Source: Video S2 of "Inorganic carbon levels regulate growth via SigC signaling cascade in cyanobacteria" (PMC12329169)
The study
The authors work with the cyanobacterium Synechocystis sp. PCC 6803. They compare a control strain (GT-T, glucose-tolerant) with a strain lacking the omega subunit of RNA polymerase (ΔrpoZ) and with suppressor lines derived from it, in ambient air and in air enriched with 3% CO2.

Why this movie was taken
It is the control strain GT-T in ambient air, one of a set of live recordings made to follow individual cells directly. Cells were grown for one day in ambient air, diluted to OD730 = 0.0175 and imaged in a 96-well plate on a wide-field microscope with a colour camera, in a chamber at 32 °C under continuous light (40 μmol photons m-2 s-1). No drug was added and no fluorescent marker is described. Single panel; one image every 2 min for 14 h; the printed clock is in hours (0.00 to 14.00 h). Scale bar 5 µm.

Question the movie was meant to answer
How do control cells behave over 14 h in ambient air: do they grow or divide, how often, and does their appearance or integrity change?

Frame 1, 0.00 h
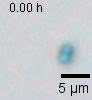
A single Synechocystis cell starts the recording intact and fully pigmented, and probably already partway through its growth toward division. It is about 3 µm wide and nearly 4 µm long including blur, slightly longer than a newborn, near-spherical cell of this species would be. Two paler zones with a darker region between them could be an early septum, but at this resolution they could equally be the cell's lens effect, so I would not call division yet.

No dye is needed, because the cell's own chlorophyll and phycobilisomes, the antennae on its thylakoid membranes, absorb the light. Its strong, even absorption argues against bleaching or lysis.

In this species, photosynthesis supplies ATP and reductant, while bicarbonate transporters and CO2-uptake complexes concentrate inorganic carbon so that Rubisco in the carboxysomes can fix it. Ambient air makes that pump essential. Fixed carbon pays for envelope and protein synthesis; once the cell is large enough, an FtsZ ring directs septation across its middle, and successive divisions often alternate planes.

GT-T has the complete RNA polymerase, including omega, so it sets the baseline for ΔrpoZ. With steady light and warmth, the test is whether this cell enlarges, divides and keeps its pigment over 14 h. A single frame cannot show growth.

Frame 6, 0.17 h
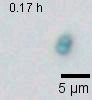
The cell holds its size, shape and pigment over these ten minutes, as expected when growth is slow compared with the interval. Synechocystis typically needs many hours to double, so carbon fixation over this time would add only a percent or so to cell volume, too little to resolve here.

The two paler zones and the darker region between them stay aligned along the cell's long axis as it moves. That makes a chance noise pattern less likely and fits two forming daughter halves, but without a deepening waist, septation remains unproven.

The cell shifts about 1.5 µm in a nearly constant direction, slowing toward the end. Crawling is unlikely: GT-T belongs to the nonmotile, glucose-tolerant lineage and carries thin pili but lacks the thick type IV pili of motile strains (PMC10068330). A smooth, decelerating glide fits passive settling, fluid flow or stage drift.

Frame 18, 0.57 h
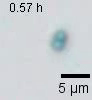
The cell is most likely still in the slow stage before separation, with its contents arranged as two halves and no measurable gain in size over these 24 minutes. The two paler zones, with the darker band between them, persist through changes in position and are now somewhat easier to tell apart. That favours a real two-lobed organisation, probably a septum growing inward with thylakoids lying along it. The outline shows no clear, progressive waist, though, and a slight focus change could sharpen the pattern just as well, so I would not claim that septation advanced.

The cell keeps its strong absorption, so there is no sign of lost antennae or a breached envelope.

Its movement is no longer a steady glide: it advances just under 1 µm, hesitates and slips back slightly, then shifts again near the end. This weakens simple decelerating drift as the whole explanation. Stage jitter or loose attachment jostled by the fluid fits better than pilus pulling in this nonmotile strain; in the companion recording of GT-T in 3% CO2, two separate pairs make such small shifts together.

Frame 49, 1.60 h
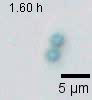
The cell now appears as two daughters, round, similar in size and still touching, so the two-lobed organisation was a real division. From 0.57 to 1.17 h the pale centres stay about 1.5 µm apart in one body, which lengthens only slightly toward the end. Between 1.20 and 1.23 h the body lengthens by about 1 µm and the centres jump to about 2.3 µm apart, with a deep waist between them; they then ease out to about 2.6 µm by 1.60 h.

A jump within two minutes is far too fast for growth, and the total pigment absorption changes by only a few percent, so existing material was rearranged. Wall hydrolases probably split an already formed septum, letting the flattened halves round up; the body narrows slightly as it lengthens, as rounding predicts. In the companion recording of GT-T in 3% CO2, a pair lying flat springs apart by about 0.9 µm in one two-minute step, and daughters of this species are known to move apart soon after cytokinesis (PMC5310064). The alternative is that a tilted pair tipped flat onto the well floor. That would readily explain why the dark middle fades and both cells look paler, as overlapping pigment no longer adds up along the light path, so tipping may have contributed.

Both daughters remain pigmented and intact. Whether their cytoplasms are sealed apart cannot be seen.

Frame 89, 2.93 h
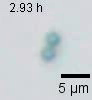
The daughters stay together as a pair and grow slowly, with no further division over these 80 minutes. Their summed pigment absorption rises by about 8% and their outline area by about 5%. That is what a doubling time near 11-12 h predicts, and cultures of the control strain at this light and temperature double in about 11.4 h (PMC4227741). Each diameter gains only 2-3%, which is why the cells look unchanged by eye. Ambient air therefore seems to supply enough carbon for growth to proceed straight after birth.

Their centres remain about 2.6 µm apart and the waist does not visibly deepen, so the abrupt change before 1.27 h was a single event and not the start of steady separation. Remaining wall, outer membrane or sticky surface polymers could hold them together.

The pair wanders back and forth by less than 1 µm, yet its axis hardly turns. A free doublet this small would be randomly reoriented by Brownian motion within minutes, so the cells are probably held to the well floor, perhaps by surface polysaccharide or the thin pili this nonmotile strain keeps. The small shifts then fit stage jitter or a slight slip better than active crawling.

Both daughters keep their pigment and round outline; the tint differences flicker between them, so they do not report pigment change.

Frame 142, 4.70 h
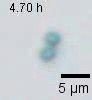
The daughters are enlarging slowly while staying joined. Their summed pigment absorption rises by about 10-14% and their outline area by about 9% over these 1.8 hours, which continues growth at a doubling time near half a day. The spacing of their centres follows only faintly, from about 2.6 to about 2.65 µm; in touching round cells it tracks mean diameter, so mass shows the gain earlier than length does. A focus change could widen the outline but would not readily add absorption.

Neither daughter shows a new waist. The lower one looks slightly oval at 4.70 h, across rather than along the pair's axis. That could be early elongation toward division in a new plane, as is common in this species, but a single blurred frame cannot establish it.

The pair's orientation hardly changes, supporting attachment to the well floor. Sustained pigment and smooth outlines give no sign of bleaching or lysis in ambient air.

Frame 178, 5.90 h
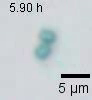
The two daughters remain joined and intact and keep growing, with no new division. Their summed pigment absorption rises by a further 8-11% and their outline area by about 6% in these 1.2 hours, so the growth rate is being held. The spacing of their centres scatters between about 2.6 and 2.8 µm and is too coarse to show a gain this small by itself.

The lower daughter's oval outline at 4.70 h does not persist: the cell looks round in most of the following hour, which weakens the idea that it was elongating for division at that time. The upper daughter now looks broader across the pair's axis, having gained 0.2-0.3 µm in that direction while its other dimension stays the same. That is probably early elongation toward a new division plane, because growth without a change of shape would widen it both ways, but it has no waist or paired pale zones.

The pair shifts by about 1 µm overall with its axis almost fixed, consistent with a shared attachment or stage drift. Both cells still absorb strongly, so pigment loss or lysis is not evident.

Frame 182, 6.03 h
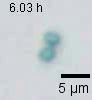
The daughters remain a joined, intact pair and grow too little in eight minutes to measure, under 1% at the rate of the preceding hours. The junction between them looks narrower, but this appears within a single two-minute step, just as video compression changes tint and texture across the whole image, and their centres stay about 2.6-2.7 µm apart. I would therefore not read it as wall hydrolases splitting the last shared envelope; a real release should also push the centres apart, as it did before 1.27 h.

The upper daughter still looks broader across the pair's axis. That keeps early growth toward a perpendicular division possible, but it has no furrow of its own.

The pair moves nearly 1 µm, fairly steadily and in one direction, with its axis almost unchanged. In this nonmotile strain, shared stage drift or slow sliding as a unit is the likely cause. Both cells keep their pigment and smooth outlines, with no sign of lysis.

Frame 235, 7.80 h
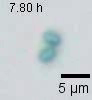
Both daughters are now probably elongating toward their own next division. The lower cell, nearly round at 6.03 h, looks oval from about 6.6 h on, and the upper cell's broader shape also persists and is clearest at 7.80 h. The lower gains about 0.4 µm along its long axis and the upper somewhat less, while both keep nearly the same width. The upper cell's long axis lies almost perpendicular to the pair's axis, as the rule for this species predicts, since each new division plane is laid at right angles to the last (PMC5310064). The lower cell's axis is only about 25° from the pair's axis, so it may have rolled or turned since birth. A focus change or compression smear would be less likely to stretch the cells in two different directions for an hour.

Growth itself has not changed pace: summed absorption rises by 7-12% in these 1.8 hours. What changes is where it goes, with the new envelope now added mainly along one axis in each cell. Sisters born together would be expected to reach this stage at similar times. Neither cell shows a furrow yet.

The junction does not keep narrowing and the centres stay about 2.8 µm apart, so the sisters are not separating. Both cells remain pigmented and intact.

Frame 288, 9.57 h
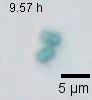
Both daughters continue to elongate in their own directions, which strengthens the reading that each is heading for its own division. The upper cell gains most, from roughly 3.2 to 3.6 µm across including blur, mainly by extending its free end. The lower cell's outer end also reaches slightly farther, though its gain is close to the blur. The change builds gradually, unlike the abrupt rearrangement before 1.27 h, so envelope growth fits better than tipping.

The upper cell now looks unevenly two-lobed, with a denser half near the junction and a fainter free end, most clearly at 9.57 h. This may be an early septum forming across the new long axis, with daughter halves lying on either side. The fainter half could instead be tilting out of focus, and no clear furrow is resolved. The lower cell's paired pale zones are less consistent.

The sisters remain attached, with centres still about 3 µm apart. Neither shows lasting pigment loss or lysis, so they appear to be sustaining growth in ambient air.

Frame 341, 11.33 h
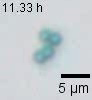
Both sisters are now dividing, turning the pair into a joined cluster of four lobes. The upper cell leads: its two halves are distinct by about 10.2 h, while the lower cell's become consistently separable from about 10.5 h. By 11.33 h the pale centres are about 1.8 µm apart in the upper cell and about 1.6 µm in the lower, with shallow notches between them. Because the notches emerge gradually and persist in both cells, FtsZ-guided septation with inward envelope growth fits better than tipping or a focus change. Whether either septum has closed cannot be seen.

The upper cell's faint free half now absorbs more nearly as strongly as its partner, so its earlier faintness was probably tilt or defocus, not pigment loss.

The upper cell divides almost at right angles to the sisters' shared axis, and the lower cell more obliquely, so the two divisions differ in direction. The upper cell has lengthened by about 0.4-0.5 µm and the lower by about 0.2 µm. Summed absorption is now about twice what the two sisters had when they became distinct some 10 h earlier. If pigment follows biomass, mass doubles in roughly 10-12 h in ambient air, with pigment and integrity maintained.

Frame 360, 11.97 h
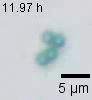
Both cells are continuing septation, with the upper one still ahead. Its two pale centres move from about 1.8 to 1.9-2.0 µm apart, and the notch between its halves stays clear from 11.67 h on, as expected if FtsZ-guided envelope synthesis is still drawing the waist inward. The lower cell's centres, mostly 1.5-1.6 µm apart, widen to about 1.7-1.8 µm in the last few frames, which is a small gain close to scatter. Septum closure remains below resolution. Summed absorption rises by another 3-4%, so growth continues while the septa form.

The original sisters settled about 2.6 µm apart, a spacing neither dividing cell has reached. That spacing followed an abrupt release of the pair, however, and such separation is commoner in isolated doublets than in clusters of four or more (PMC5310064). It is therefore a poor clock for septation, and the doubling of mass is the better guide to the length of the cycle.

The upper cell's free half again looks fainter than its partner. Because this comes and goes without shrinkage, tilt or defocus fits better than antenna loss. All four lobes remain pigmented, intact and joined, and they shift together with little turning.

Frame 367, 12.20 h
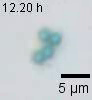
Septation is probably continuing in both cells, but too slowly to show a measurable advance over these 14 minutes. The upper cell's pale centres stay about 1.9-2.0 µm apart, and the lower cell's hold the 1.7-1.8 µm reached just before. This near-standstill is expected when each septum is built by gradual inward synthesis of peptidoglycan and outer membrane over a cycle lasting many hours.

The band between the upper cell's halves looks darker from 12.00 h, but it appears in a single step as compression refreshes the image texture. It therefore does not show septum closure or thylakoid rearrangement.

The four lobes hold their arrangement while the cluster jitters and ends less than 1 µm away, mostly through a late shift. A shared slip or stage drift fits better than cells pulling independently. The upper free half remains fainter without shrinking, and all lobes stay pigmented, with no sign of lysis.

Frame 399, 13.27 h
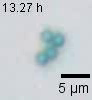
The lower cell is probably narrowing its lead-lag with the upper one, as septation continues slowly in both. Its pale centres, about 1.7-1.8 µm apart at the start, lie mostly around 1.8-2.0 µm apart from 12.57 h on. By 13.27 h its halves look rounder, with a clearer notch between them. The gain is close to frame-to-frame scatter, but gradual inward envelope synthesis with rounding of the new poles would produce it. The upper cell stays near 2.0-2.1 µm, so it shows little further advance, and neither pair reaches the 2.6 µm of the original sisters at 1.27 h. Septum closure remains unresolved.

The four lobes keep their arrangement while the cluster wanders, ending about half a µm away. Daughters evidently remain held together through a second division, probably by residual envelope or surface polysaccharide.

The upper free half is again the faintest, but its absorption fluctuates without progressive loss, so tilt or defocus still fits better than antenna breakdown. No lobe shows lysis after 13 h in ambient air.

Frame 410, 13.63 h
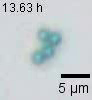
The lower cell is probably catching up with its sister as septation continues slowly in both. Its pale centres lie about 1.75-1.85 µm apart early on and mostly 1.9-2.0 µm apart from 13.47 h, while the upper cell's stay near 2.0-2.1 µm. The gain is barely above scatter, but it continues the trend noted at 13.27 h and is what slow inward envelope growth, with rounding of the new poles, would produce. Neither pair reaches the 2.6 µm of the original sisters, and septum closure remains unresolved.

The sharper lobes and darker bands at 13.63 h appear in one compression refresh, so they are not evidence of completed septa or rearranged thylakoids.

The two lobes facing each other across the older junction stay about 2.5 µm apart, so the sisters are not separating while they divide. The cluster moves roughly 0.6 µm with little turning, again fitting a shared slip or stage drift. All four lobes remain pigmented, without signs of lysis, and the upper free half remains merely the faintest.

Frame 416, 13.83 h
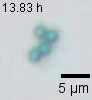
Septation has not measurably advanced over these 12 minutes, as expected for envelope synthesis spread over hours. The pale centres in both cells now lie about 2.0-2.1 µm apart, so the lower cell has essentially drawn level with its sister. The sharp lobes and dark bands at 13.63 h soften within a few minutes, with no change in spacing, which confirms that they were a compression effect.

Neither dividing cell has sprung apart to the 2.6 µm at which the original sisters settled. That does not date the septa, because cells in a cluster of four often stay together after division. Summed absorption is now 2.1-2.4 times that of the two sisters at about 1.5 h, so each lobe carries on average at least as much pigment as a sister did when it first became distinct. By mass, this generation is essentially complete.

The older junction stays near 2.5 µm and the cluster slides about 0.7 µm almost without turning, so the lobes remain bound together. All four stay pigmented and intact; the upper free half is still the faintest, without shrinking.

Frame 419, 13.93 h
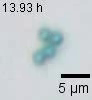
The four joined lobes hold their stage of division over these six minutes, too short a time for slow envelope synthesis to deepen a septum measurably. The upper cell's pale centres go from about 2.0 to 2.1 µm apart while the lower cell's go from about 2.1 to 2.0 µm. Opposite changes this small are scatter, so the sisters remain level and neither septum can be called closed.

The cluster slides about 0.8-0.9 µm in one direction with little turning, and the older junction stays near 2.5-2.6 µm. Residual envelope or surface polysaccharide probably still binds the lobes, and stage drift or a shared slip explains the motion in this nonmotile strain.

Near the end of 14 h, this control lineage has gone from one two-lobed body, at or close to the end of a division, to four pigmented lobes, and its summed absorption has grown a little more than twofold. That is slightly more than one doubling of mass in ambient air, without lasting antenna loss or lysis. The upper free half remains merely the faintest.

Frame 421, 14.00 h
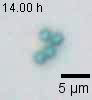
The four joined lobes end the recording at the same stage of division, as expected when septal envelope grows over hours and only four minutes have passed. The pale centres remain about 2.0-2.1 µm apart in both cells. The older junction looks narrower and the lobes differ more in tint, but only in the last frame, where a compression refresh disturbs the image, so neither daughter separation nor pigment change follows. The cluster barely moves.

Over 14 h in ambient air, this lineage went from one two-lobed body to two sisters and then to four pigmented lobes. I should qualify the count of divisions: the first ended in visible daughters at about 1.2 h, while in the second neither septum is shown to be closed. Mass is clearer than septa, because summed absorption more than doubled after the sisters became distinct, a doubling time of roughly 10-12 h if pigment follows biomass. Carbon acquisition evidently sustained growth without visible lysis or lasting antenna loss. This is a single lineage, however, and by itself cannot give the strain's division rate or show whether carbon supply limited it.

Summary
Synechocystis uses light to make ATP and reductant, and from other work is known to concentrate inorganic carbon around Rubisco in carboxysomes. The fixed carbon pays for new envelope, and FtsZ guides septation. Only the cells' own pigment gives contrast here, so carbon uptake and FtsZ are inferred, not seen.

The single body at 0.00 h was two-lobed and probably at the end of a division. Between 1.20 and 1.23 h it lengthened by about 1 µm into two round sisters with almost no change in total absorption. Its septum probably split abruptly; a tilted pair tipping flat is the alternative and may have contributed. The sisters stayed joined and grew steadily from then on. Their summed absorption rose by 30-40% between about 1.5 and 6 h, although each diameter changed too little to notice by eye. From about 5-6.6 h growth became visible as elongation of each cell along its own axis. One sister became two-lobed by about 10.2 h and the other by about 10.5 h. Their notches and spacing advanced slowly, and the lagging sister had drawn level by 13.83 h. At 14.00 h four pigmented lobes remained joined.

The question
Control cells in ambient air do grow and divide. One division yields visible sisters at about 1.2 h, and both sisters are far into the next by 14.00 h, though septum closure is never resolved. Growth is nearly exponential: absorption more than doubles after 1.5 h, giving a doubling time of roughly 10-12 h if pigment follows biomass. Cultures of the control strain at this light and temperature double in about 11.4 h (PMC4227741). The new lobes, 2.0-2.1 µm apart, have not sprung to the sisters' 2.6 µm, but cells in clusters often stay together, so this does not lengthen the estimate. Appearance changes through shape, with no lasting pigment loss or lysis; tint fluctuations are unreliable because of compression. One lineage cannot give the strain's rate. In the companion recording, GT-T in 3% CO2 grows about twice as fast, which suggests that carbon supply limits growth in air, though that too is only one small group of cells.

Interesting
1. One sister divides almost perpendicular to the pair's axis, the other at only about 25-35° to it (7.80-14.00 h). In this species daughter planes were perpendicular to the mother's in 140 of 140 cells (PMC5310064), so the oblique sister may have rolled after birth. I am fairly confident of the axes in projection, but not of the cause. Three-dimensional imaging of tagged FtsZ and DNA, with Min mutants, would test it.

2. The sisters separate by about 1 µm within two minutes, yet then stay joined through the next septation. A pair in the 3% CO2 recording makes a similar jump while lying flat, which suggests sudden failure of a closed septum under wall tension; a stacked pair in the ΔrpoZ recording in air instead tips over, so tipping is also possible. Residual envelope or surface polysaccharide may hold the cells afterwards. GT-T is nonmotile and lacks thick type IV pili (PMC10068330), so active pulling is unlikely. Side-view imaging with a membrane dye, and mutants in wall hydrolases or polysaccharide, could separate the options.

3. One sister becomes two-lobed first, and the other catches up. Sister generation times are strongly correlated in this species (PMC5310064), so a small lag that closes is plausible; unequal inheritance at birth could cause it. Confidence is low, because the difference is close to blur and one half may be tilted. Tracking many sister pairs with membrane dye and tagged FtsZ would show whether the lag is real and linked to birth size.

